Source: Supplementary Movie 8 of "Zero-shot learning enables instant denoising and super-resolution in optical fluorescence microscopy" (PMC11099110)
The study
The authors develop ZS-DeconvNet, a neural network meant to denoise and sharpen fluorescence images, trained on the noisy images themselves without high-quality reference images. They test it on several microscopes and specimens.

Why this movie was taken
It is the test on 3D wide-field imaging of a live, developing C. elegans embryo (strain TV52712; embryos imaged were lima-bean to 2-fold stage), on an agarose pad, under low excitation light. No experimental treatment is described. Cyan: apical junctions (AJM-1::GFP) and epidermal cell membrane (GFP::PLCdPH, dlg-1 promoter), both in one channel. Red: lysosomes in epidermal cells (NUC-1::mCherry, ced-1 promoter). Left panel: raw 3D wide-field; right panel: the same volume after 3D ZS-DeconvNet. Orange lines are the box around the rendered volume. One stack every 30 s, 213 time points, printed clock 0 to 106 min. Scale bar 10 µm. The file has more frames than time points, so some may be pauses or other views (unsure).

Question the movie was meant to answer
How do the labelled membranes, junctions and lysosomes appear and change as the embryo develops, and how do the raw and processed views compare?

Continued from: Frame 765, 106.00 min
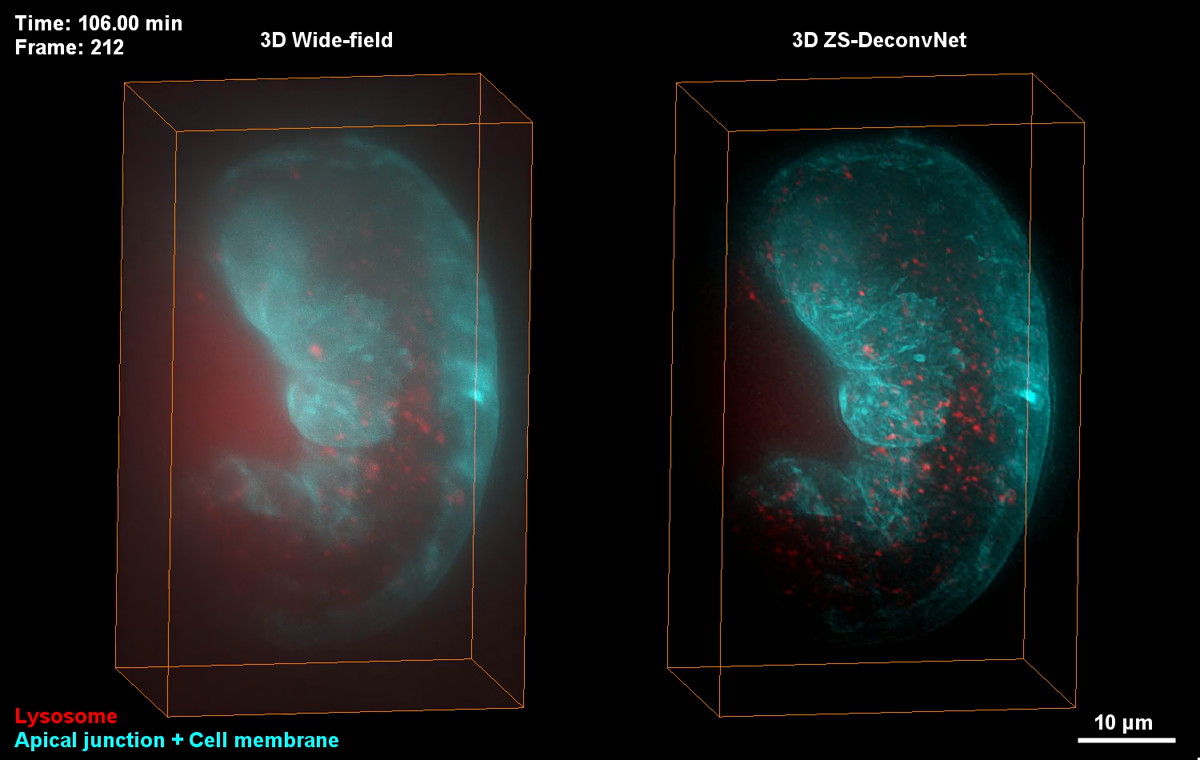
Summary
The embryo is in epidermal morphogenesis: an epithelial sheet, joined by apical junctions, covers a body that is bending. In other work, actomyosin tension carried through these junctions first elongates the worm, and muscle contractions join in from about the 1.7-1.8-fold stage (PMC11189629). At 0 min the embryo is bean-shaped. Its membranes and junctions are strongest at the presumed ventral fold and splay across the flank, and NUC-1 lysosomes are densest in the larger lobe, possibly the head. Between about 8 and 22 min the flank lines shorten or vanish, and by 30 min the fold holds a compact stack of rounded, closed cells. Near the outer curve, nearly all the cross-borders between presumed dorsal cells seen at 0 min are missing at 30 min, while a boundary along the body persists.

The embryo then starts to move. At 41 min all tissues shift by several micrometres and are almost back by 42 min, and a smaller excursion follows at 44 min. The cleft deepens and opens between about 56 and 77 min. From about 92 min the body switches between two postures every one to three minutes. Brief, reversible movement favours muscle contraction with bending or rolling over cell rearrangement. The outer epidermis bulges and flattens within a minute, repeatedly, after 70 min. The eggshell limits the outer contour, so elongation would show mainly as deeper folding, and it cannot be measured here. Ventral closure remains unproven.

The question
The movie answers this well at tissue level: epidermis splayed at 0 min, compacted by 30 min, and wrapped around a deep cleft with a rounded lobe late on, with rapid movement added from 41 min. Lysosomes persist throughout and shift with the tissue; their slow dimming fits bleaching. The loss of dorsal borders by 30 min supports the hypodermal fusion named in the movie's title.

Both panels show the same domains, movements and largest lysosomes. ZS-DeconvNet gives clearer cell outlines, small puncta and thin borders, best seen in the cut volumes at 0 and 30 min. It can also exaggerate: at 32-35 min the cleft signal rises by up to about 80% in the processed view but only about 5% in the raw one. Without a high-quality reference, the finest lines cannot be verified. Depth resolution stays poor, as the rod-like lysosomes in the side view show. Junctions and membranes share one channel, and the movement makes single organelles hard to follow.

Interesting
1. Diffuse NUC-1::mCherry fills the cleft and stops at the body wall, clearly by 30 min and still at 106 min. In other work NUC-1 is secreted and acts on dying cells far from its source (PMC2752799), so this may be DNase in the fluid around the embryo. I am moderately confident it is extracellular; cleaved mCherry tag could also give it. Photobleaching the fluid, a secretion-defective NUC-1 and unlabelled siblings would test this.

2. Box-like borders near the outer curve at 0 min are mostly gone at 30 min, although a long boundary beside them remains. Dorsal cells are probably fusing into hyp7, which normally happens between the comma and two-fold stages (PMC5612239). Confidence is moderate, because the planes may not match exactly. Matched planes every 30 s, separately coloured junction and membrane markers, and *eff-1* mutants, which block this fusion, would decide.

3. The outer epidermis bulges at 74, 77 and 81 min and again at 95 and 98 min, at the same sites, and is smooth between, while a bright patch builds up there. The sheet probably buckles as muscles bend the body. Confidence is moderate for movement as the cause and low for what makes the bright patch. Faster imaging with a muscle calcium reporter, in wild-type and muscle-paralysed embryos, would test this.

